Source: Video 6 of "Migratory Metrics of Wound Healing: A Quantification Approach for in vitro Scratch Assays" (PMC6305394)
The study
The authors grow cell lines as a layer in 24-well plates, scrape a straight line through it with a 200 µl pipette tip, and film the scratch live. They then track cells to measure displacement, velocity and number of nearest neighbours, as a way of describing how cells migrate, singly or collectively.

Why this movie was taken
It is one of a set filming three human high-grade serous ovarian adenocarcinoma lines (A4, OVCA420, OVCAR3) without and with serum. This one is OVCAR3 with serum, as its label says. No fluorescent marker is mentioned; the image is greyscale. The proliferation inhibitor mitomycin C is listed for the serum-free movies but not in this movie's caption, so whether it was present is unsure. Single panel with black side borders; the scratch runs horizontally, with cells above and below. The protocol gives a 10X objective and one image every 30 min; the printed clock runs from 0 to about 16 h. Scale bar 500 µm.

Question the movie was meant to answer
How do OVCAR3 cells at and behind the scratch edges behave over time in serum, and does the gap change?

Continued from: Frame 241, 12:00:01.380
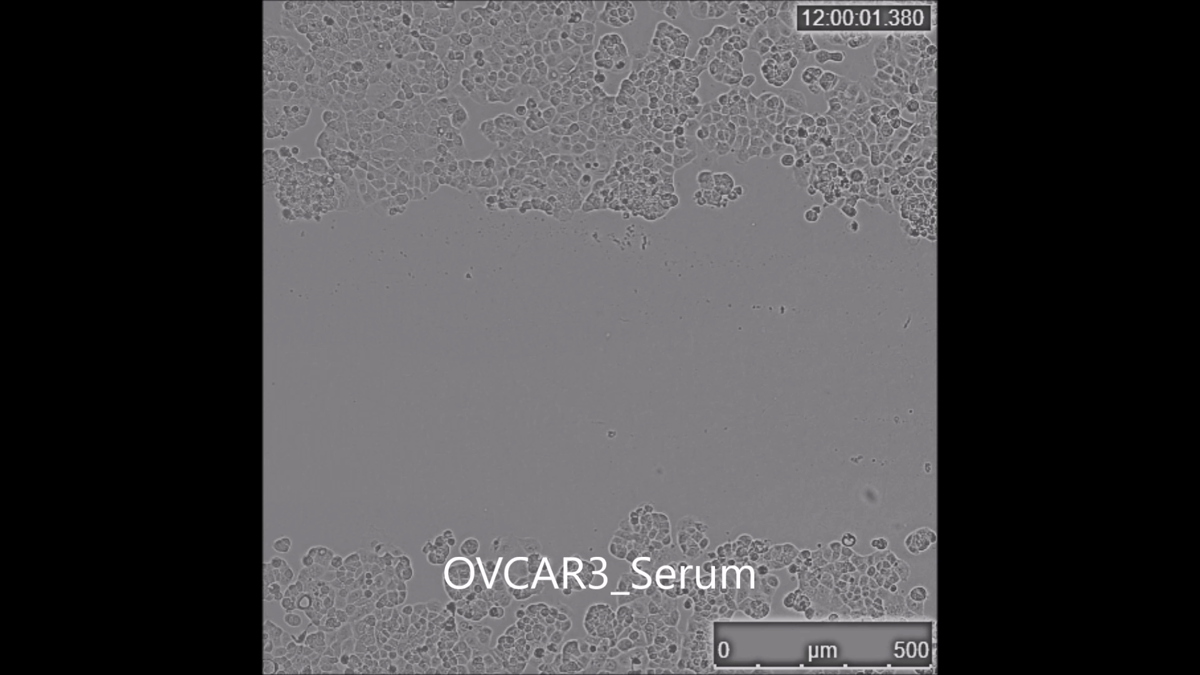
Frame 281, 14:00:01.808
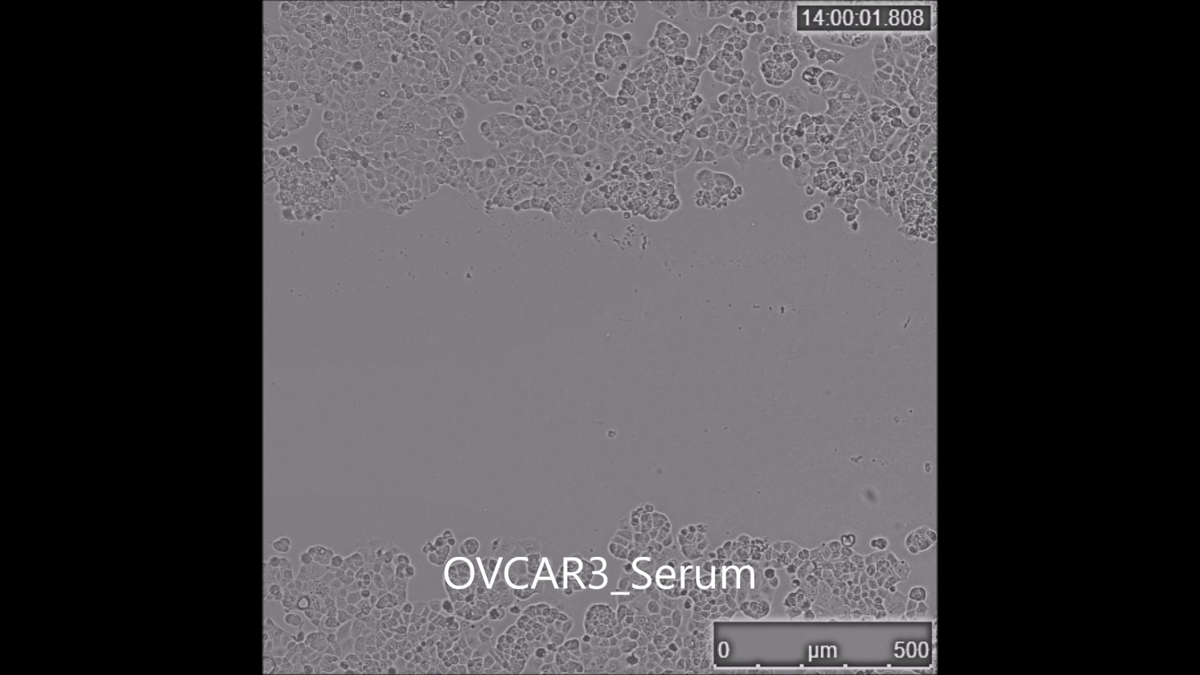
The OVCAR3 layer keeps adding cells by division, now right at its edge, while the wound stays about as wide. At the upper edge behind the small island, a cell stands out at 13 h as a compact, angular body. Half an hour later two small, dark, rounded cells lie side by side there, and by 14 h both have flattened against each other. This repeats the rounding, splitting and re-adhering seen earlier in the layer. On a small lower-edge clump, two dark rounded cells at 14 h may be another division. Such divisions add cells without any visible closure, since the daughters settle where they were born.

Flat cells keep taking small amounts of ground: beside the heap next to the ragged clump, a faint lobe becomes a pointed margin, while the cells between these clumps hold a concave edge anchored at points, as contractile tension between adhesions would produce.

The small island's lumpy lobes become smoother arcs without travelling, probably through tighter junctions or flattening. The dark tip cell and mid-gap body still stay put.

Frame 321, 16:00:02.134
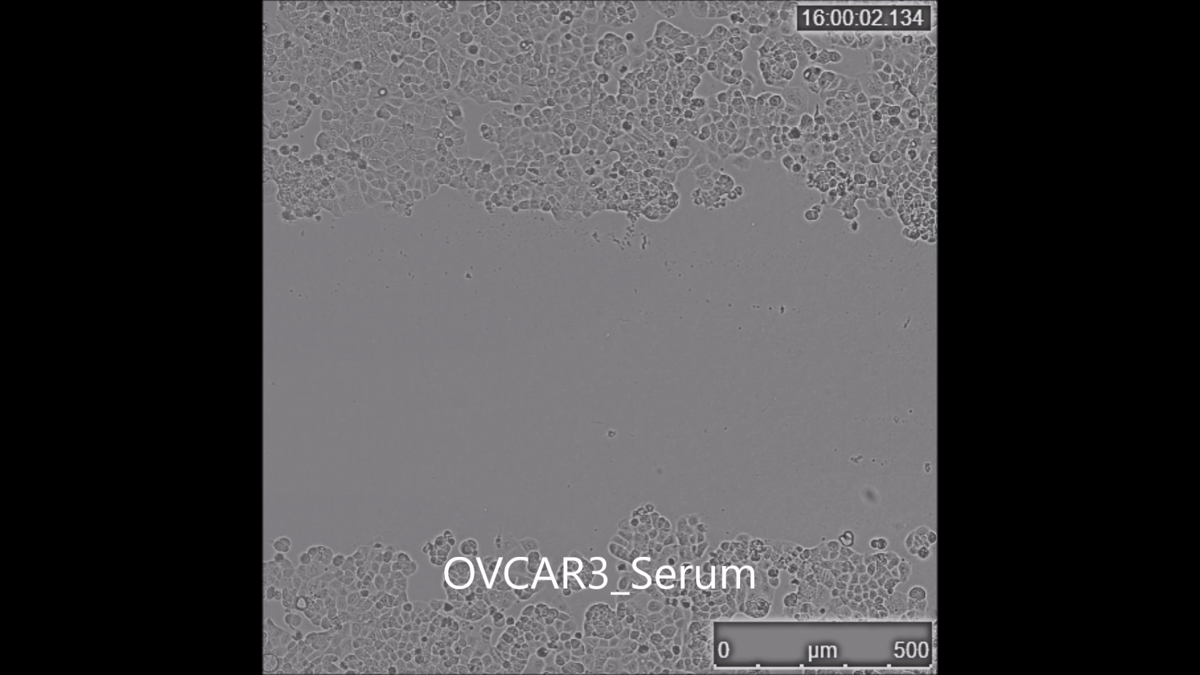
The OVCAR3 cells now join neighbouring groups by flattening, closing small spaces within the layer while the wound remains open. The two daughters born behind the small upper island spread into thin polygonal cells. By about 15 h the island's side lobe facing them loses its bright rim, and flat cells show in its place. By 16 h this chain seems to bridge the island to the sheet behind, though true junctions cannot be confirmed. The island's larger, smooth lobe keeps its rim until about 15.5 h, then turns lumpy. At the lower edge, the two adjacent clumps also come to look continuous. Rac-driven spreading followed by cadherin contact could produce both mergers, with division supplying part of the upper bridge.

Behind the upper edge, a large flat cell extends across part of an open pocket, which narrows. Ground is thus gained mainly between existing neighbours, at cell-width scale.

Over 16 h the gap stays near 700–800 µm, narrowing by only about 10–25 µm, with no sheet advance or clear single-cell invasion. Serum therefore does not suffice here for sustained, directed migration; probably cohesion or weak traction limits it, but this movie cannot separate these causes.

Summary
OVCAR3 cells behave as a cohesive epithelium in which spreading, probably Rac-driven, competes with contraction and adhesion, probably through actomyosin and cadherin junctions, while division keeps adding cells. No molecule was imaged, so these mechanisms are inferred; in other work OVCAR3 shows surface E-cadherin and cobblestone-like sheets (PMC3065274). At 0 h the patchy layer held flat islands, heaped clumps and open pockets on either side of a 700–800 µm scratch. By 2.5–6.5 h clumps had become more compact, and flat edge cells pushed out thin margins that their bodies did not follow. Divisions are seen at about 2, 3, 5, 6.5, 9.5 and 13.5 h, with daughters that mostly flatten within about an hour; one further rounded cell with a plate-like line gave no visible daughters. Pockets in the upper layer shrank steadily from about 3–4 h, to less than half of their early area by 16 h. By 10.5 h flat cells filled the notch beside the large heap, and by 16 h thin cells seemed to bridge the small island to the sheet. The layer thus became more continuous through spreading and division, while the wound stayed open.

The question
In serum, cells at the scratch edges hold nearly the same line for 16 h: the gap narrows by only about 10–25 µm, roughly one cell width. Behind the edges, cells divide, rearrange, flatten and fill pockets while staying in contact, and no cell clearly escapes singly. The movie answers the gap question clearly for this field, but the behaviour question only partly: cells were not tracked, heaps hide individual cells, and the shares of division and spreading in the filling are not measured. The divisions show that proliferation was not fully blocked. In the companion movies, A4 cells in serum close a narrower scratch of about 400 µm within 16 h, whereas OVCAR3 without serum also leaves its gap open. The stalling therefore seems to belong to this line rather than to the assay, but single fields cannot establish the effect of serum or the cause.

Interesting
1. Pockets inside the layer fill while the scratch does not (1 versus 16 h). Cells may need neighbours on both sides, or scraping may have removed matrix that OVCAR3 needs; A4 crossing a scratched surface argues against damage that stops every cell type. The contrast is fairly certain, its cause unknown. Test: recoat the scratch with fibronectin or collagen, or make the gap with a removable insert.

2. A large, round cell in the upper layer swells into a clear ring nearly 50 µm wide by 8.5 h, fades by 10.5 h and leaves two small, dark bodies by 12 h. It is most likely a dying cell whose membrane balloons with fluid; confidence is moderate. Test: confocal imaging with membrane, DNA and death dyes.

3. The small island compacts, re-spreads and then seems to bridge to the sheet, with little net travel, and part of the bridge comes from a cell that divided between them at 13.5 h. Division may supply what migration does not; confidence is moderate for the sequence, low for the mechanism. Test: repeat with a confirmed division block, and image E-cadherin and actin with ROCK or myosin II inhibited.

